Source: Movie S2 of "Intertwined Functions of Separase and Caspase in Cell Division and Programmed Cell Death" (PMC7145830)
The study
The authors use C. elegans mutants to ask whether two related cysteine proteases, the separase SEP-1 (known for separating sister chromatids) and the caspase CED-3 (known for programmed cell death), have overlapping functions. They film embryos of single and double mutants.

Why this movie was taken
It shows the sep-1 single mutant, for comparison with ced-3 single and sep-1; ced-3 double mutants imaged on the same slide under the same conditions. The worm is a live gravid adult, sep-1(e2406); ruIs32, carrying a temperature-sensitive separase mutation. It was grown overnight at 15 °C from mid-L4, immobilised with levamisole on an agarose pad, and imaged at 19.5 ± 0.2 °C. Embryos are viewed inside the mother. Green is GFP-tagged histone H2B (pie-1 promoter), marking chromosomes and nuclei. Single panel, widefield fluorescence, 20X objective, several focal planes scanned per time point. One image per minute according to the methods; 121 frames, so about 2 h if none were dropped. No clock or scale bar is visible.

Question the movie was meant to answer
How do chromosomes, nuclei and embryo shape behave over time in embryos of this mutant inside the mother?

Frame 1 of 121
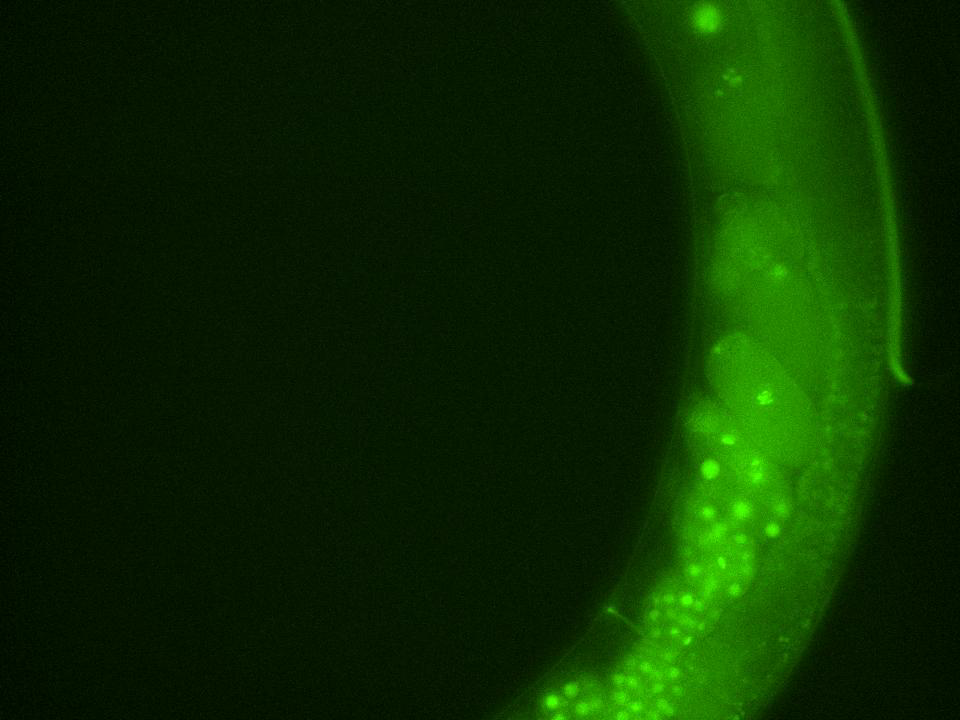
The uterus of this hermaphrodite works as a production line. Oocytes arrested in meiotic prophase pass through the spermatheca, are fertilised, complete meiosis and begin dividing as they move toward the vulva. H2B-GFP reports chromatin at each step. At anaphase, separase (SEP-1) normally cleaves cohesin so that sister chromatids can part. It also drives cortical granule exocytosis at anaphase I of meiosis, which helps build the eggshell, and contributes to cytokinesis. In other work, e2406 affects chromosome segregation little but strongly reduces granule exocytosis, and shifting L4 animals to 20 °C gives only dead embryos (PMC5919728). Filming at 19.5 °C after growth at 15 °C therefore sits just below the lethal range, and the eggshell may be the more sensitive readout than chromatid separation.

The line is occupied throughout. In the proximal gonad, one oocyte has a round nucleus and its neighbour has separate chromosome dots, as in diakinesis. Below the presumed spermatheca, an elongated embryo holds a single cluster of condensed chromosomes near its centre, probably a zygote approaching first mitosis; the small spot at one end may be a polar body. Embryos nearer the vulva contain progressively more and smaller nuclei, and a few compact plates or bars suggest mitosis. Earlier divisions therefore succeeded at least in part, though overlapping focal planes prevent judging whether segregation was accurate.

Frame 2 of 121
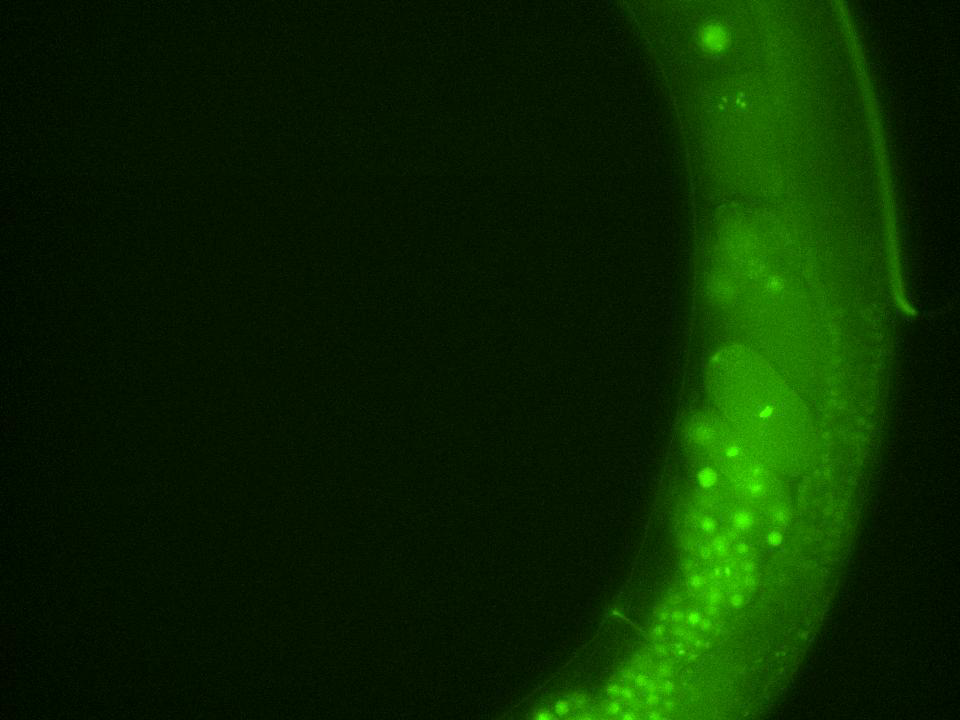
The zygote has moved from prometaphase to metaphase of its first division. Its loose cluster of condensed chromosomes has drawn into one compact bar within about a minute, consistent with spindle microtubules capturing kinetochores and aligning the chromosomes. This supports the earlier reading of a zygote near first mitosis. The bar lies across the embryo's long axis, so the spindle probably runs along that axis, as in normal first divisions. Separase acts at the next step, so this congression does not yet test the mutation.

An older, many-celled embryo nearer the vulva provides a first hint: one of its cells had a single chromatin bar and now has two parallel bars close together. This is most likely early anaphase, implying that enough SEP-1 activity remains there to release sister chromatids. Lagging chromatin bridges cannot be excluded at this resolution. The compact chromatin in a cell beside the zygote has not separated. The oocyte's chromosome dots remain discrete, and their new arrangement may only reflect focus.

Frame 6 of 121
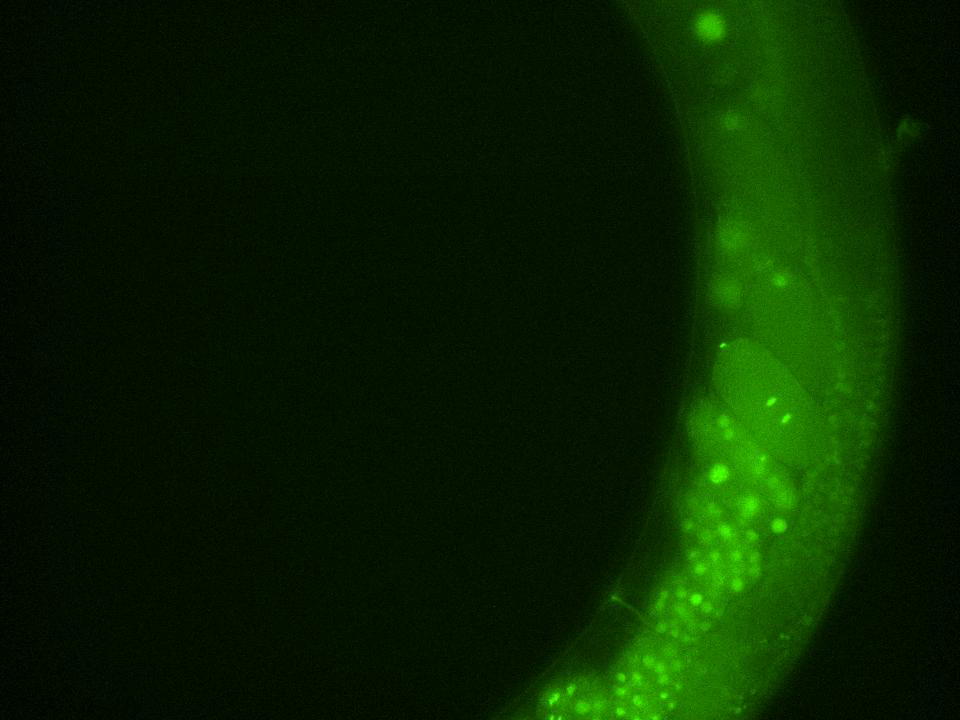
The zygote has entered anaphase of its first division, so this embryo apparently retains enough separase activity to release its sister chromatids at 19.5 °C. Its chromosomes stayed aligned for about another minute, then the plate split into two parallel sets within a minute, and these have kept moving apart along the embryo's long axis. No chromatin bridge is resolved, but fine bridges or miscounted chromosomes would escape this objective. The zygote has not yet cleaved, so cytokinesis is untested. The chromatin spot at its tip persists, supporting the polar body reading.

The cell beside the zygote split its single chromatin mass even earlier, and the daughter masses now look rounder, as in telophase. In the older embryo, the paired bars moved farther apart and then lost their bar shape, strengthening the anaphase interpretation.

The mature oocyte is being ovulated. Its chromosome dots gathered as they slid toward the uterus, and the constriction that lay ahead of the cell a few minutes ago now lies behind its chromatin. The oocyte has therefore probably entered the spermatheca, where it would be fertilised; the next oocyte keeps its round nucleus.

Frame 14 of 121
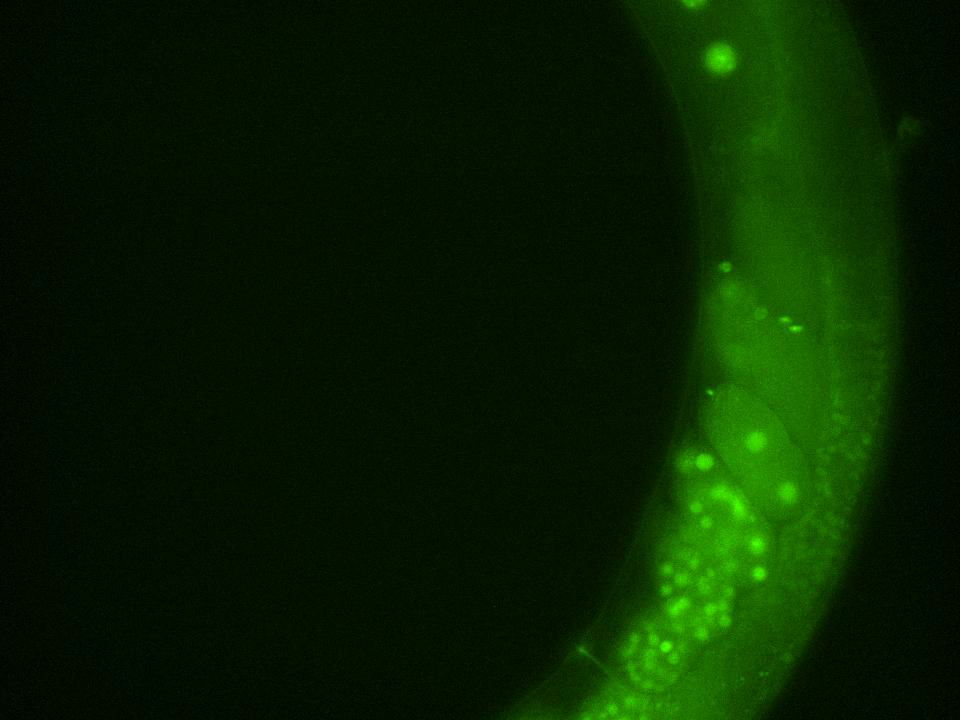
The zygote's two chromosome sets have left mitosis and rebuilt interphase nuclei. The separated bars rounded up within a few minutes, then swelled and dimmed as chromatin decondensed, and the nuclei moved farther apart. This spacing suggests a two-cell embryo, but no furrow is resolved, so cytokinesis remains unproven. The outline stays smooth.

In the next younger embryo, one compact chromatin cluster near the cell edge has split into two small parallel bars lying close together. A third, fainter spot beside them is probably the first polar body, so this is more likely anaphase II of meiosis than anaphase I or a mitosis. In other work, separase-dependent cortical granule release happens at anaphase I and the shell is sealed by anaphase II (PMC5603424), so that step has probably passed unseen here.

In the older embryo, a rounded nucleus condensed into a bar and then divided within about five minutes, so cycling continues. The egg that was ovulated a few minutes ago has left the spermatheca: its compact chromatin emerged on the uterine side about six or seven minutes after the oocyte entered. The embryos then shifted toward the vulva and the gonad's next oocytes advanced, as expected if the incoming egg pushed the line along.

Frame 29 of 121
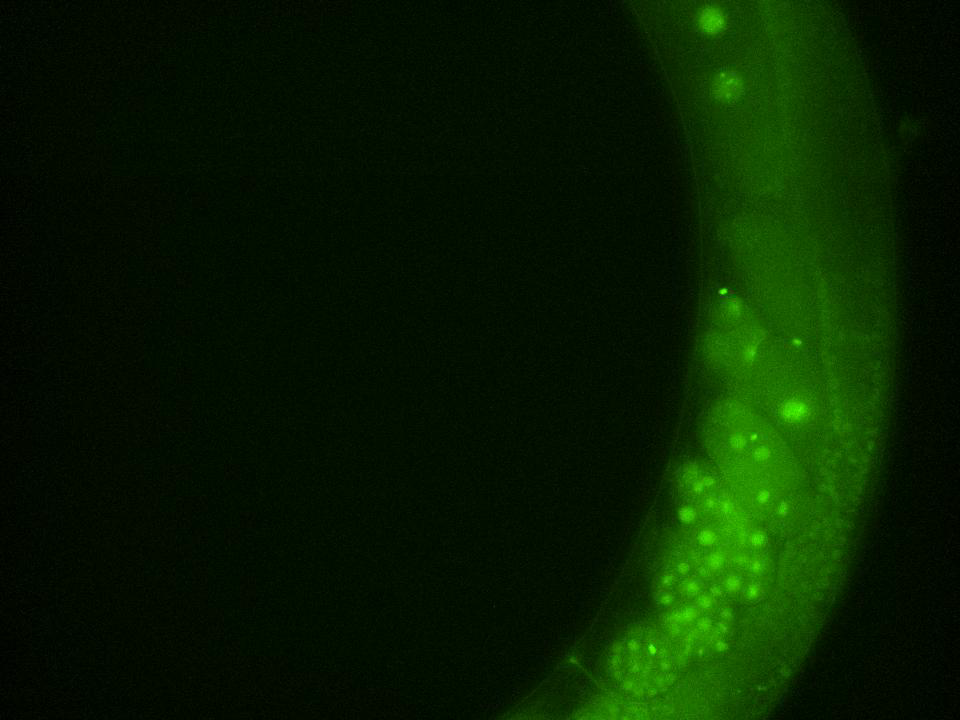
The two-cell embryo has gone through its second round of mitosis, and its cells kept separate clocks. The nucleus nearer the polar body condensed first and had split into two sets, about 20 minutes after the zygote's own anaphase, when its sister held a single bar, which separated within about three minutes. In wild-type embryos, the anterior AB cell likewise leads P1, so the end near the polar body is probably anterior. This asynchrony suggests that first cytokinesis succeeded, although no furrow is resolved. Both cells' chromatin is now rounding up.

The compact spot at the embryo's tip moved inward as AB divided and now lies between its daughters, so the extra dot there is most likely a polar body, not lagging chromatin. In other work, AB-lineage cells engulf the second polar body within minutes of the four-cell stage (PMC11581207); the move would fit that, but membranes are not labelled.

The next younger embryo now supports the meiotic reading. One anaphase set remained a compact, polar-body-like spot, while the other apparently decondensed into a pronucleus. About 15 minutes later, a larger two-lobed mass lies deeper inside, probably meeting pronuclei.

Older embryos continue dividing, and the proximal oocyte now shows discrete chromosomes, as expected before ovulation. No gross segregation failure is evident.

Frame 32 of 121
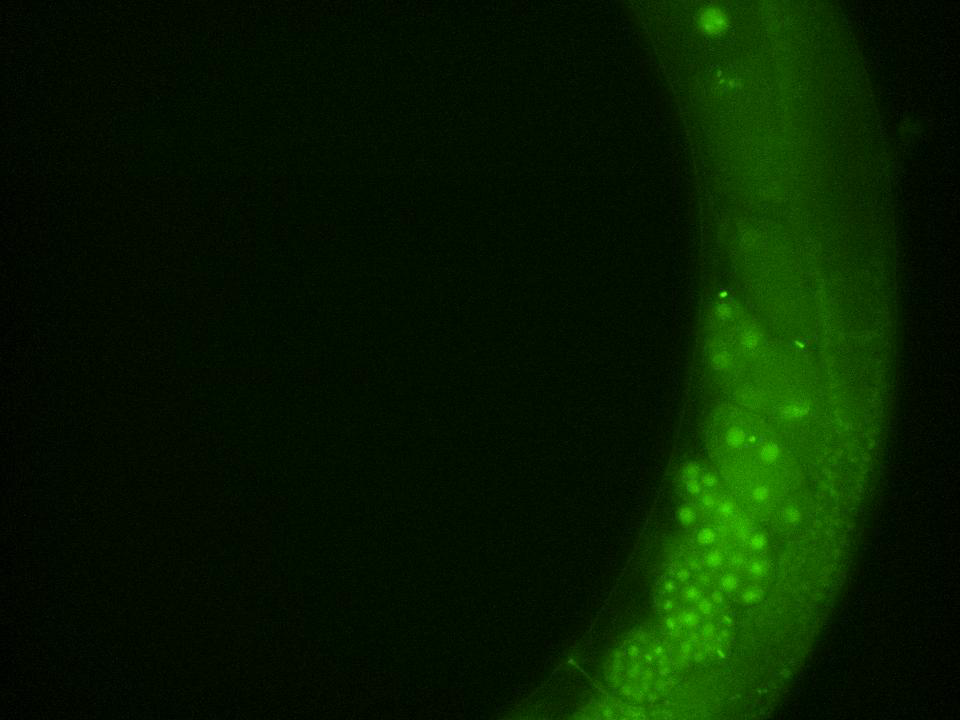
The proximal oocyte has matured: its nuclear envelope has broken down, preparing it for ovulation and meiosis. The diffuse H2B-GFP around its chromosomes faded within one to two minutes, leaving bare, discrete dots, as expected when free nuclear histone escapes into the cytoplasm. The neighbouring oocyte keeps a round, filled nucleus, so maturation remains one at a time.

The two joined pronuclei in the young zygote have probably begun the same transition for first mitosis. Their two-lobed mass rounded, became irregular, then dimmed into an elongated patch, suggesting prometaphase, although focus may contribute.

In the four-nucleus embryo, chromatin has decondensed into round, swollen nuclei, completing mitotic exit. The extra dot beside the leading pair stayed compact, favouring a polar body over lagging chromatin.

Near the vulva, one bright chromatin bar apparently resolved into two small masses, consistent with anaphase. Separase function therefore still appears sufficient for visible division, and embryo outlines remain smooth.

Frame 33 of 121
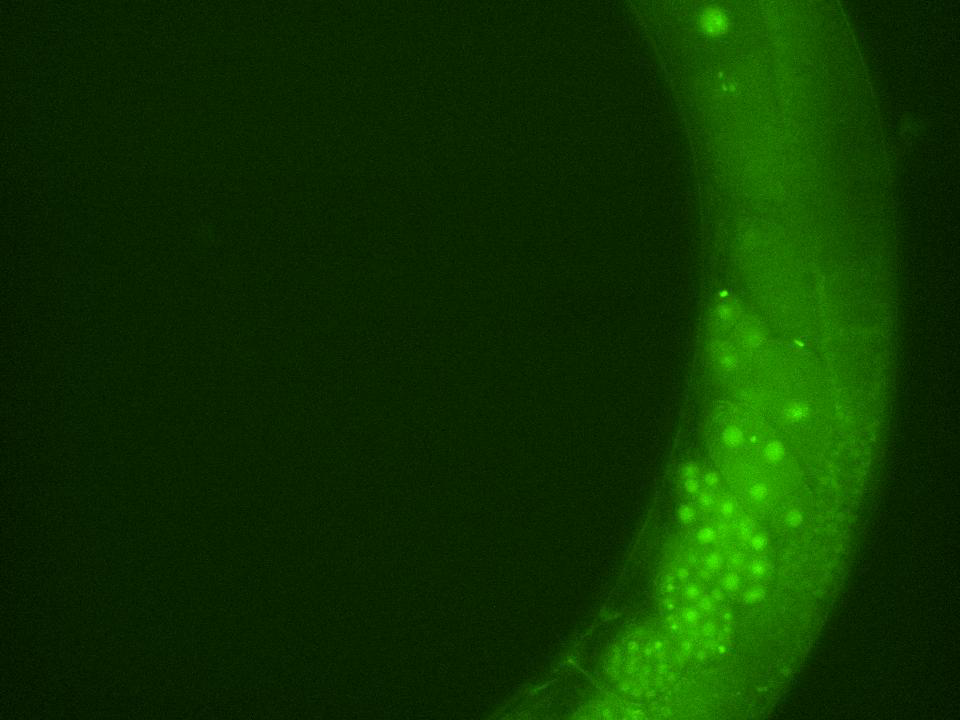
The young zygote is still in prometaphase of its first mitosis. Its elongated chromatin patch has contracted within about a minute into a compact, slightly grainy cluster, consistent with condensed chromosomes being gathered by the spindle. No flat plate has formed, so its first separase-dependent step is still ahead. The small bright bar at this embryo's far end is unchanged, as expected for polar-body chromatin.

In the maturing oocyte, the chromosome dots have rearranged but remain discrete and unenclosed, supporting nuclear envelope breakdown; ovulation has not occurred. Its neighbour keeps an intact nucleus.

The four-cell embryo's nuclei remain round and have drifted slightly apart within each sister pair, with the compact extra dot still outside them. In the small embryo nearer the spermatheca, one nucleus looks more diffuse, which may be only focus. Background brightened everywhere, so overall signal does not indicate more histone. Embryo outlines remain smooth.

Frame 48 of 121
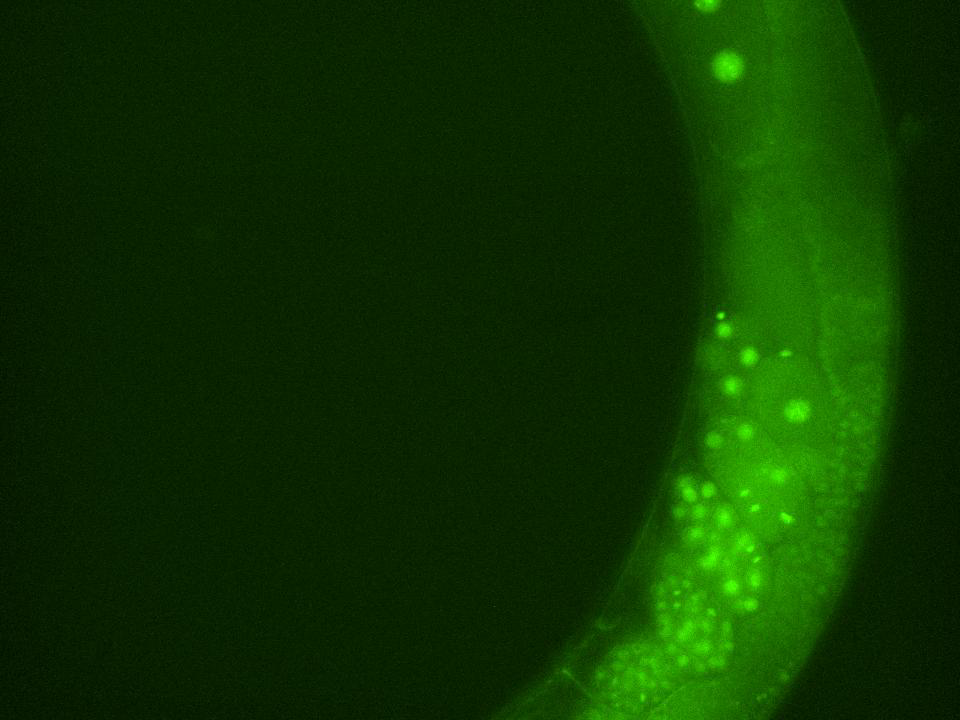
The four-cell embryo has run its third mitotic round in a cell-by-cell sequence. The paired nuclei nearer the presumed anterior condensed together into grainy chromosomes, then compact clusters; at least one clearly split before daughter nuclei rounded up. Next, a posterior nucleus formed a bar and separated into two masses, while its neighbour stayed round and only now forms a bar. In wild type, ABa and ABp lead, then EMS, then P2. This match suggests that fate-linked cell-cycle timing survives the mutation and that enough separase remains for visible separation.

The next younger embryo has probably completed its first mitosis, deep and out of focus. Its prometaphase chromatin blurred without a resolved plate, but several minutes later two soft nuclei lay side by side. One has since risen into focus and is now large, round and grainy, presumably one of the two daughters; the accuracy of that segregation could not be seen.

The mature oocyte was ovulated. Its chromatin slipped into the presumed spermatheca, emerged on the uterine side about five minutes later and then faded from focus, while the next oocyte, its nucleus intact, advanced.

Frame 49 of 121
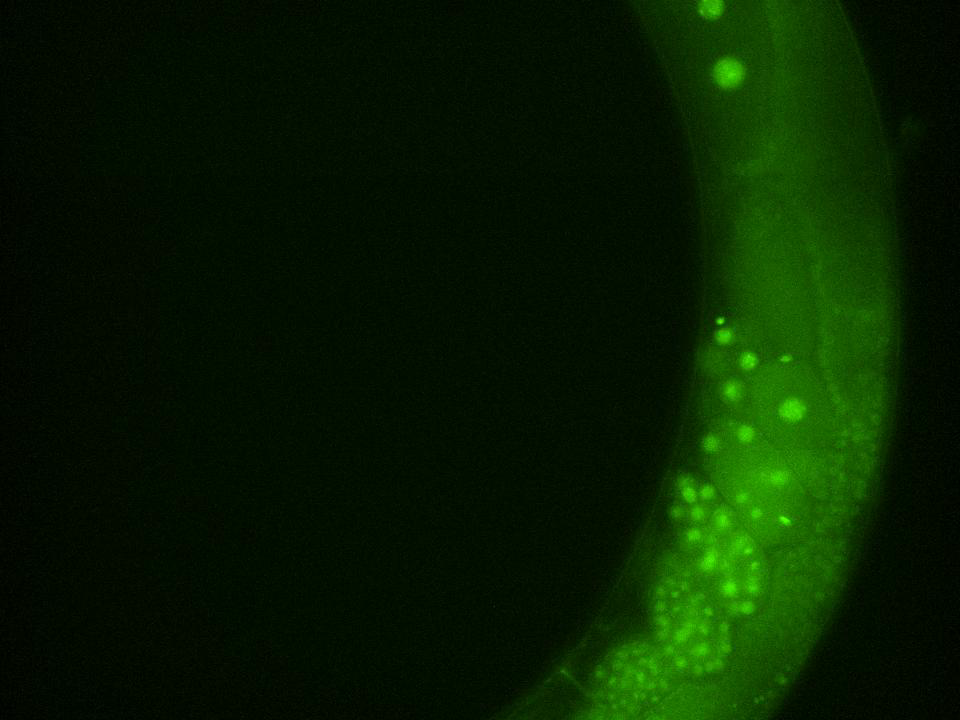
The presumed EMS cell of the former four-cell embryo is completing mitotic exit. Its two daughter chromatin masses, compact and bar-like a minute ago, have rounded and dimmed without a resolved bridge, consistent with telophase decondensation. The neighbouring presumed P2 still holds a single tight bar, so it is probably in metaphase, with its separase-dependent step still ahead. The lag between these cells therefore persists.

In the older embryo beside it, a close pair of chromatin bars has moved slightly farther apart, as expected for continuing anaphase. The nuclei of the small embryo nearest the spermatheca, beside the bright compact dot, look grainier, perhaps an early sign of chromosome condensation, though focus could sharpen them too.

The next younger embryo keeps its large, round, grainy nucleus, with no plate or split. This fits prophase of its second division, presumably in AB, while the sister nucleus stays out of focus. Both visible oocyte nuclei remain round and filled, so the next maturation has not begun.

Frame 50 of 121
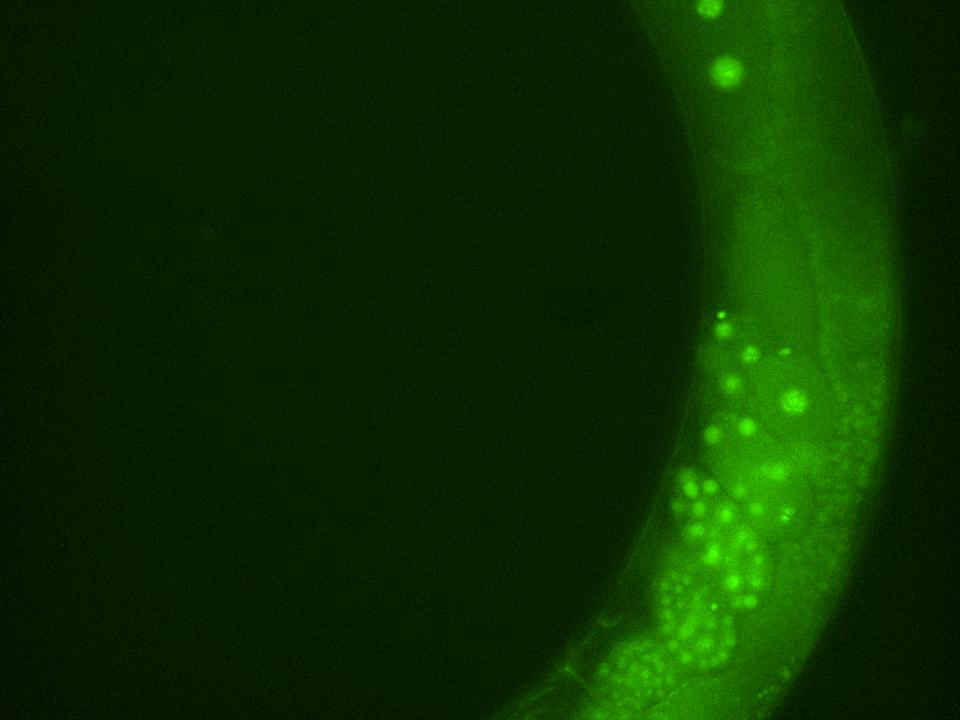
The presumed P2 cell is probably entering anaphase, the step that tests separase. A minute ago its chromosomes formed one tight bar; now they form a small cluster of bright points, apparently in two closely spaced groups. Cohesin cleavage would let sister chromatids part like this, but the groups are less tidy than the parallel bars of earlier anaphases. A tilted plate seen partly face-on could look similar, since the embryos also shifted slightly, so imperfect separation cannot be inferred yet.

The presumed EMS daughters look softer and rounder, consistent with chromatin continuing to decondense after mitosis. In the older neighbour, the paired bars are giving way to rounder, blurred masses, probably telophase, although focus may contribute.

The next younger embryo's large nucleus shows coarser bright grains within a still-round outline. This strengthens the prophase reading: chromosomes are probably condensing before nuclear envelope breakdown. Both oocyte nuclei remain round and filled.

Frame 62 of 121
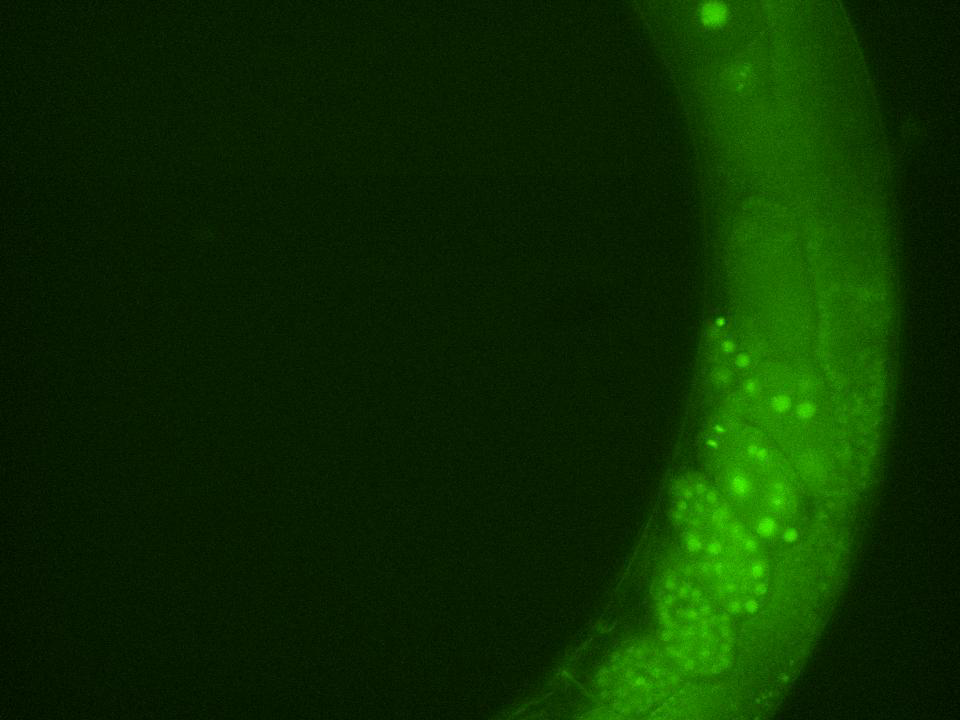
The next younger embryo has passed a clear separase-dependent step. Its grainy nucleus collapsed into a compact cluster, formed a bar and split into two parallel sets within about four minutes; these have now rounded into daughter nuclei. A faint out-of-focus glow lies beyond them. This was therefore probably AB dividing, with P1 out of focus. It came roughly 20 minutes after that embryo's first mitosis should have reached anaphase, matching the older sibling's pace.

In the sibling, the presumed P2 did divide, leaving one larger and one smaller nucleus, as expected for C and P3. Its two visible AB-lineage nuclei then condensed, aligned and separated nearly in step, about 11 minutes after P2. An older embryo made a similar wave of paired bars, now small nuclei, and the small embryo nearest the spermatheca also divided, with one bar visibly splitting into a pair. No persistent bridge is resolved.

The proximal oocyte's filled nucleus has become sparse dots: the next nuclear envelope breakdown, about 30 minutes after the last.

